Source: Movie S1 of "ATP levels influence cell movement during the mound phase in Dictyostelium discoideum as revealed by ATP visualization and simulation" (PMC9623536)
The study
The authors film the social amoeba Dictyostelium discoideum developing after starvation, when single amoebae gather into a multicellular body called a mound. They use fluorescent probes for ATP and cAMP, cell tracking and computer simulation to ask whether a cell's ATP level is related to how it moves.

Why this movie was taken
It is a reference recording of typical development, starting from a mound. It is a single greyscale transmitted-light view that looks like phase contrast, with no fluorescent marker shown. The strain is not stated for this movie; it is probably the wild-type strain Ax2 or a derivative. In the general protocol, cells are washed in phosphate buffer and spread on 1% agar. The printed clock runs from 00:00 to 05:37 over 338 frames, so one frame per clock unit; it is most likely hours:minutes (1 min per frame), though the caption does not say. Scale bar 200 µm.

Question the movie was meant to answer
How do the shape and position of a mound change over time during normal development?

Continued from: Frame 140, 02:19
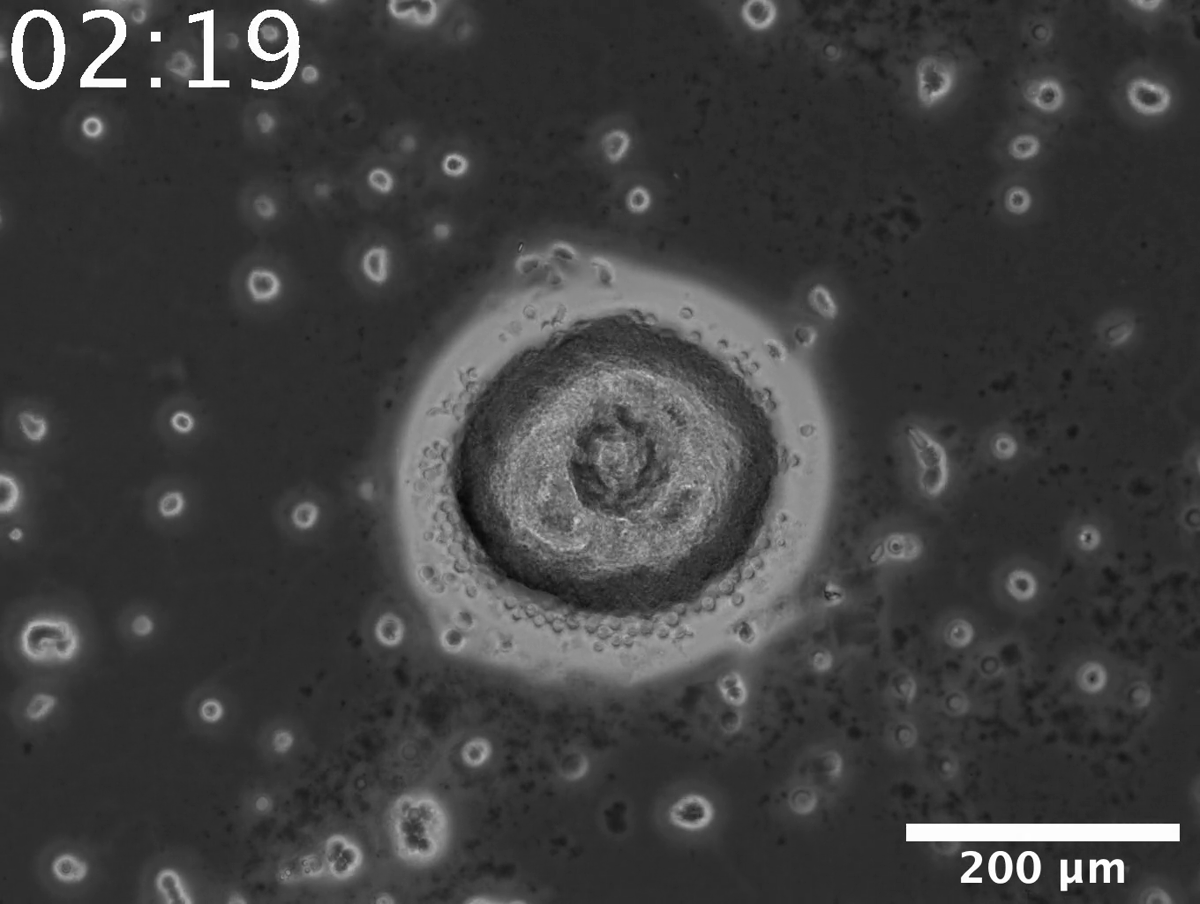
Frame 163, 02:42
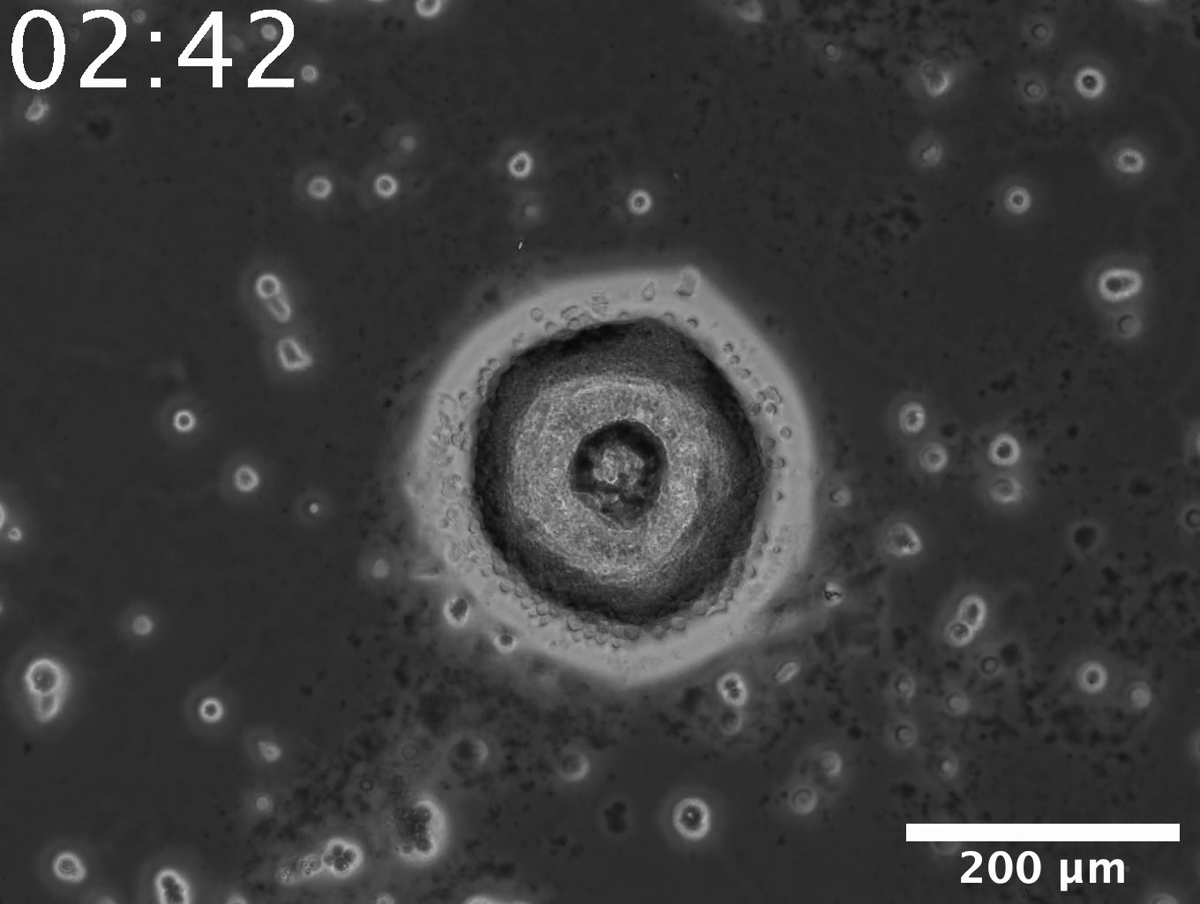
The mound is probably beginning to raise a tip from its centre, seen end-on. The central disc swells to about 80-90 µm by 02:27, so the narrowing noted at 02:19 was not steady. It then tightens to roughly 70 by 80 µm, while its border darkens into a continuous, smoother ring around a mottled core. That suggests a steeper or taller edge, as cells pack and push upward; without a side view, height remains inferred, and prestalk sorting remains unproven.

Around the disc, the curved patches smooth into an even, finely streaked ring, so circulating cells are probably packed more uniformly. The mound still rotates counterclockwise, more slowly than before: ring texture turns at about 4-6° per minute if the clock reads minutes, and the disc at about 3°. The outline's bulges travel the same way, which is why it alternates between wide and tall.

The footprint shrinks to about 210 by 225 µm and the fluid film also narrows, supporting a steepening body. Amoebae from a small clump enter the film by 02:27, and more cross by 02:38, while rounded cells still line the foot.

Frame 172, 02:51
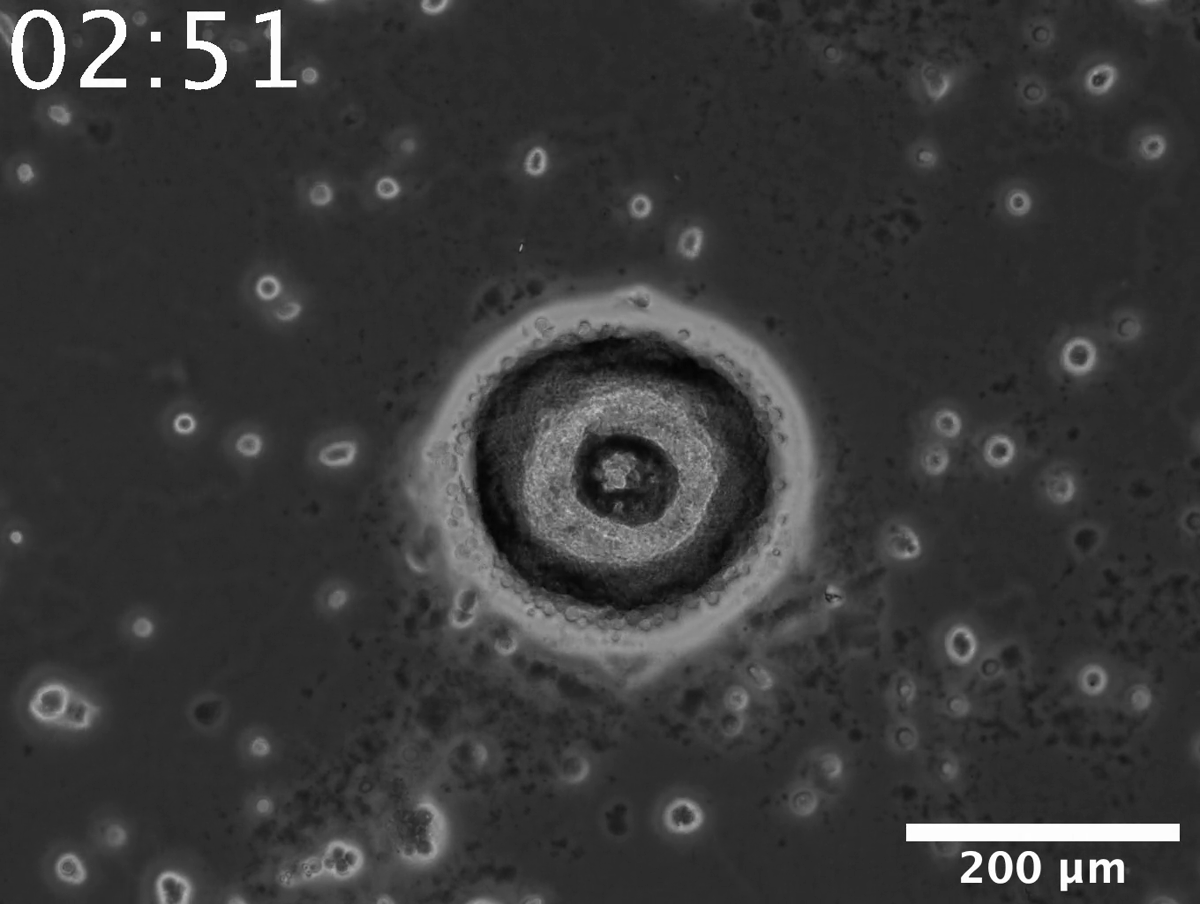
The mound's central domain keeps condensing, strengthening the case for an early tip seen end-on. The disc rounds from about 68 by 79 µm to about 68 µm across. Its dark border thickens into a broad collar, leaving a small, pale, off-centre core. Its cells are probably packing into a steeper protrusion, though height and prestalk identity still cannot be read here. An irregular, speckled part of the collar shifts from the bottom toward the lower right, fitting continued counterclockwise turning.

The mound contracts further, to about 214 by 200 µm, with its long axis now sideways. The boundary between flank and inner ring sharpens, as steepening sides would produce. The fluid film also draws in on several sides, and its loose cells now lie mostly against the foot.

Cell traffic is not only inward: one amoeba elongates out of the film's upper edge, crawls clear by about 02:46, then rounds up. Another crawls roughly 50 µm closer to the mound without reaching it, so response to any attractant probably varies between cells.

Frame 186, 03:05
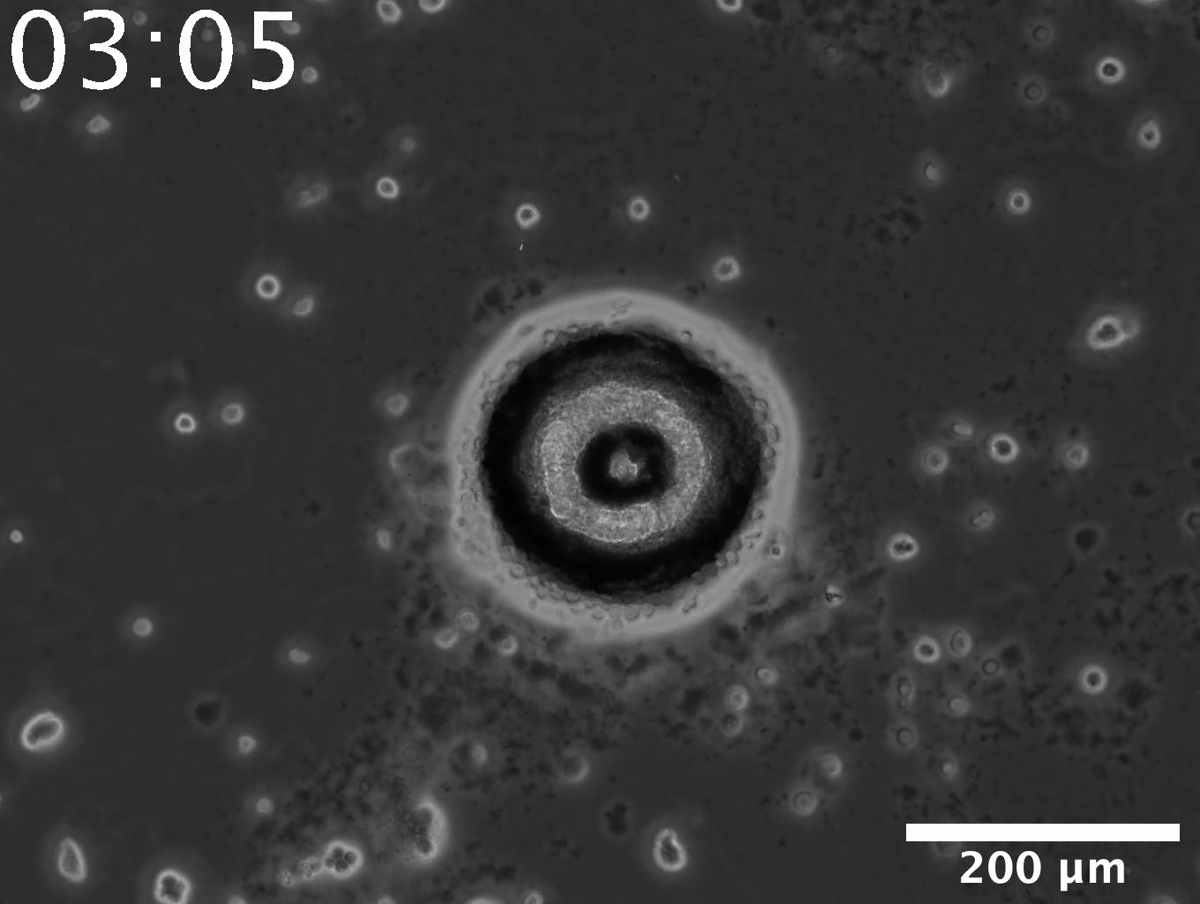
The mound keeps contracting while its central domain tightens into a compact, dark-sided body, which strengthens the case for a tip rising toward the viewer. The disc narrows from about 68 to roughly 60-64 µm, and its speckled collar becomes smooth and nearly uniform around a smaller, better centred pale core. The cells there are probably packing behind a smoother, steeper surface. The pale inner ring shrinks by about a tenth while the flank darkens, and the footprint falls to about 207 by 193 µm. Together these suggest cells moving up as the sides steepen, though height remains inferred.

Contraction does not stop circulation. Before fading, the lumps in the collar move from the bottom toward the right side, and the texture of disc and inner ring turns counterclockwise at about 3-5° per minute if the clock reads minutes, so the condensing body still rotates slowly.

The fluid film retracts, leaving some amoebae outside its left edge. One amoeba crawls about 50 µm toward the film there but stops short, and another above moves about 40 µm closer, so some cells still approach as recruitment dwindles.

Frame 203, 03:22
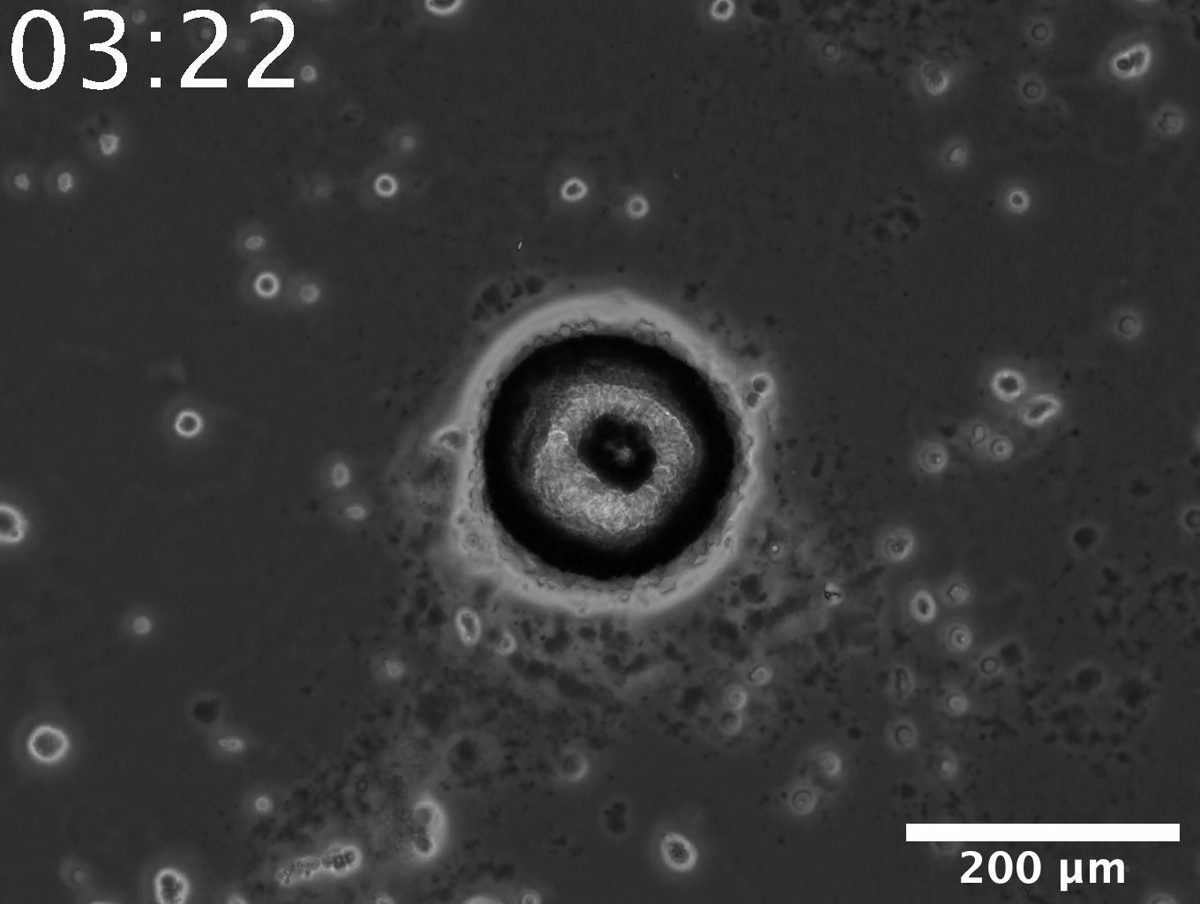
The mound is drawing in faster and more cleanly, as it would if cells were being carried up from a shrinking base into a taller body. Its footprint falls from about 210 by 193 to 183 by 177 µm, roughly a fifth less area, and the dark flank becomes broader, blacker and smoother, fitting steeper sides. The central body tightens to about 57 µm and its pale core dims, so the presumed tip is probably still rising, though height is not visible here. Adhesion and actomyosin contraction probably drive this compaction.

The mound contracts unevenly: its right and lower margins withdraw while the left edge barely moves. The inner ring becomes lopsided and lumpy around its edge. No single lump lasts long, but the ring's cell-scale texture still turns counterclockwise at about 3° per minute, or 2 µm/min if the clock reads minutes, so circulation continues at a fraction of its earlier speed.

Recruitment has not ended. An amoeba above the mound elongates and enters the film by about 03:11, and another contacts its left edge by 03:14. As the film retracts, cells at its upper right border are probably being left behind.

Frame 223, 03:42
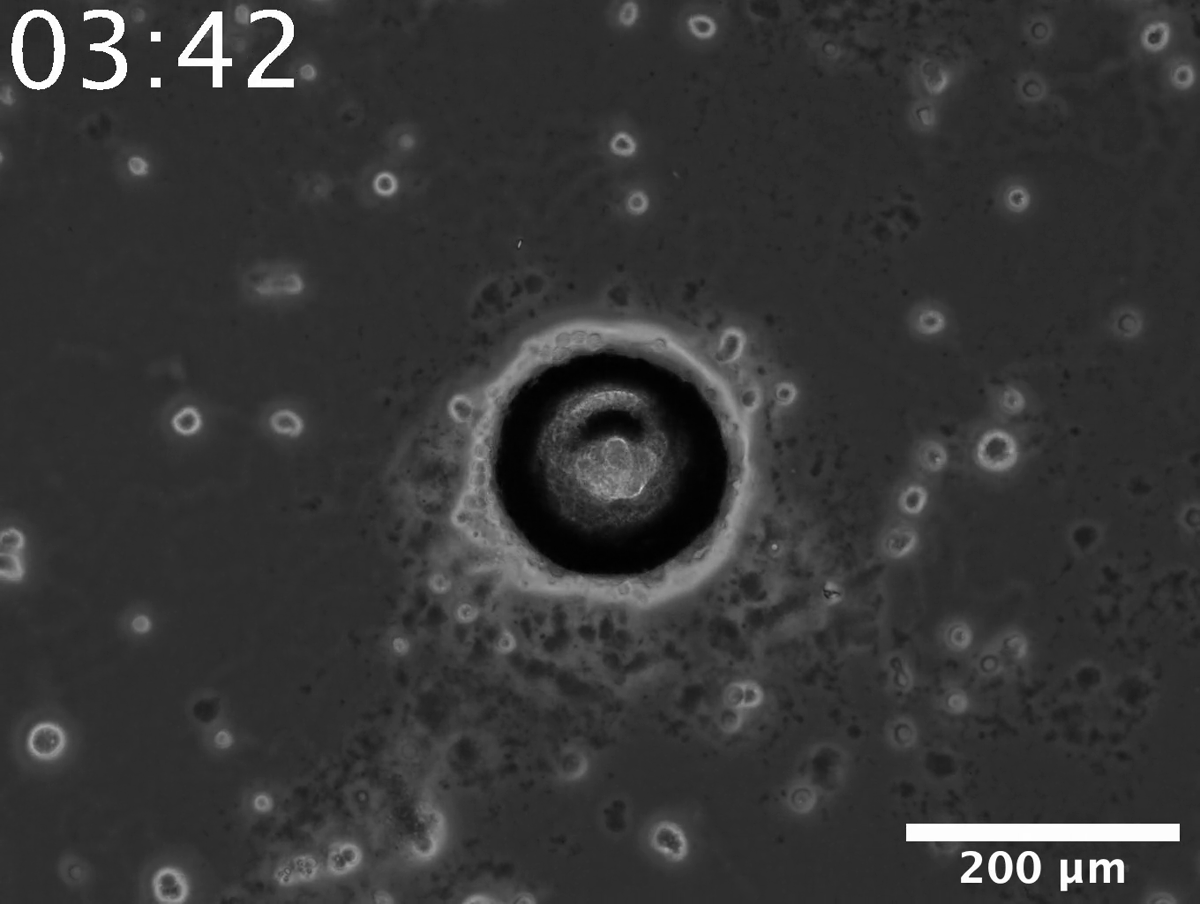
The rising tip is probably losing its radial symmetry and leaning to one side, as early fingers often do. The closed dark collar gives way by about 03:29, when its pale core disappears, and the dark area then shrinks to a crescent on the upper side by 03:39. Below it, a pale mottled lobe about 45 µm across shows its cell texture clearly by 03:42. The crescent is probably a steep face bending light away, while the lobe may be the tip's apex tilted off centre. Unequal cell movement or adhesion could produce this, but an irregular fold in the summit would look similar. Circulation is probably dying down: texture around the summit still drifts counterclockwise at about 2 µm/min until 03:32 and roughly 1 µm/min after that, if the clock reads minutes.

The base contracts to about 171 by 163 µm, roughly 15% less area, mostly by its upper margin withdrawing, which supports cells still moving upward. The film retracts too, and an amoeba in its upper right edge ends up outside. Another amoeba to the left crawls some 50 µm or more away, so recruitment is probably nearly over.

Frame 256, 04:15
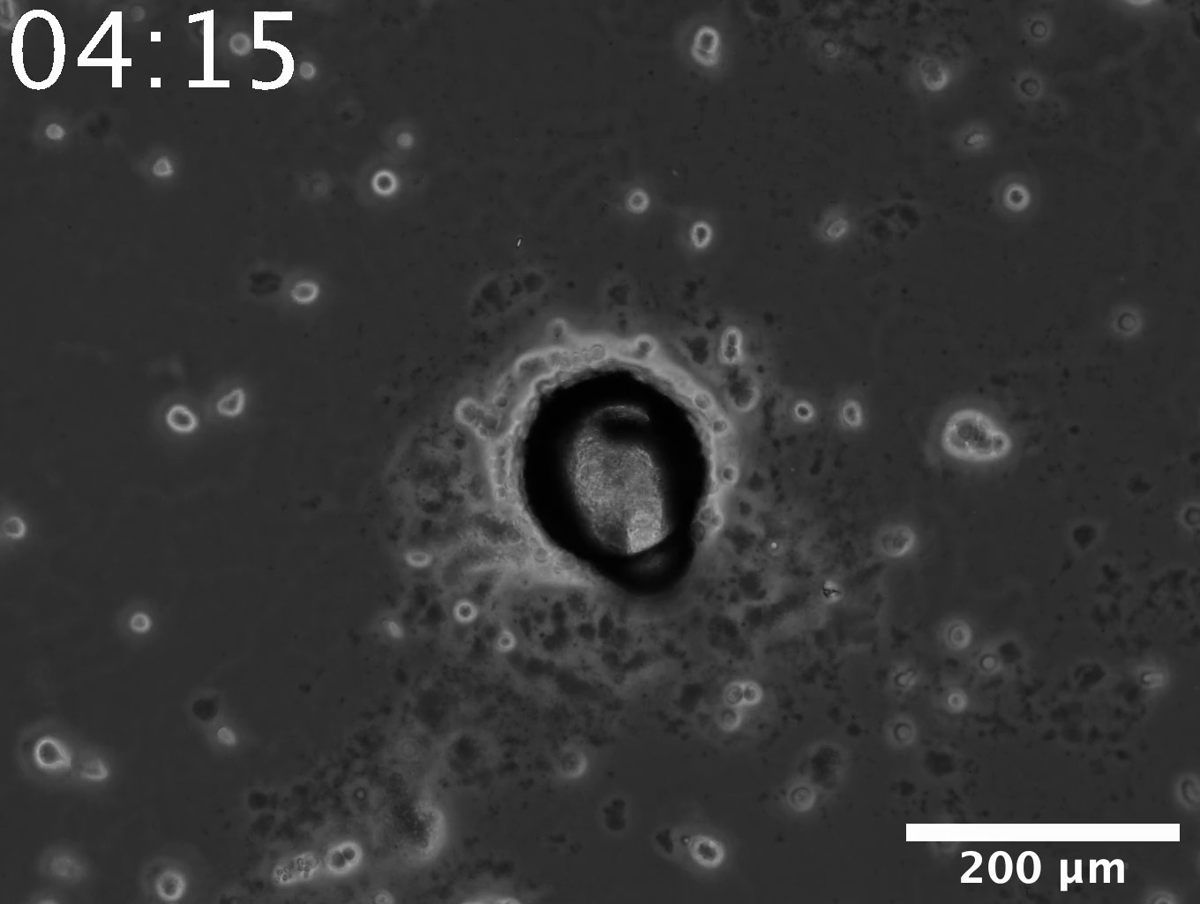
The mound has become a finger, and its tip is now bending over the base. The pale lobe seen at 03:42 stretches steadily to one side from about 03:53 and reaches the lower margin by 04:10. By 04:15 a rounded, dark end about 65 µm wide pushes past that margin. This is the first direct view of a projecting tip, and it favours a leaning finger over the summit fold I considered earlier. Known tips organise the cells behind them through cAMP signalling, but nothing here shows those signals. The base narrows from about 171 to 133 µm, so cells are probably still moving up into the finger. Whether it will lie down as a slug is not yet clear.

The withdrawing base leaves rounded cells in the fluid film, mostly along its upper and left edges. Well to the right, several amoebae gather from about 03:48 into a compact clump roughly 50 µm across, so some stragglers still adhere to one another without joining the mound.

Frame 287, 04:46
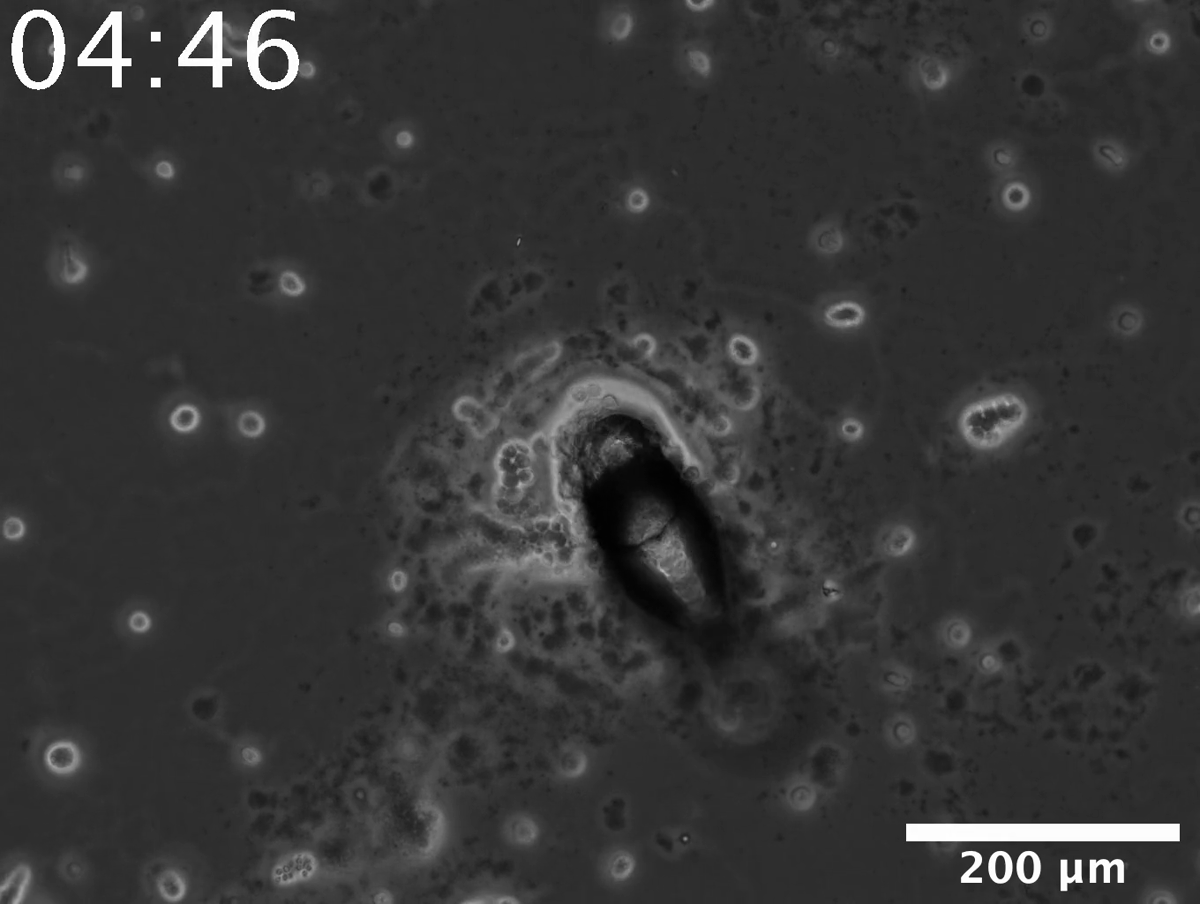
The finger is lengthening quickly away from the base, and its tip is now probably lifting off the agar. The leading end advances about 115 µm between 04:20 and 04:46, or 4-5 µm/min if the clock reads minutes. It stays distinct until about 04:36, then blurs while neighbouring amoebae remain sharp, as expected if it rises out of focus. The bulk follows: the round base with its narrow neck becomes a tapered body roughly 90 µm wide, so cells are probably streaming forward into the finger. What guides them is unsettled: one reporter study saw cAMP waves spread back from slug tips (PMC6478855), another saw oscillations vanish as mounds elongate and slugs migrate (PMC6345914).

The rear margin withdraws 30-40 µm, and its trailing end thins into a patch where cell-scale texture shows. Clumped cells remain beside it from about 04:30, so some have lost contact with the main mass. A dark line crosses the body by 04:41, probably a bend or crease. A slug raising its front and early culmination both remain possible.

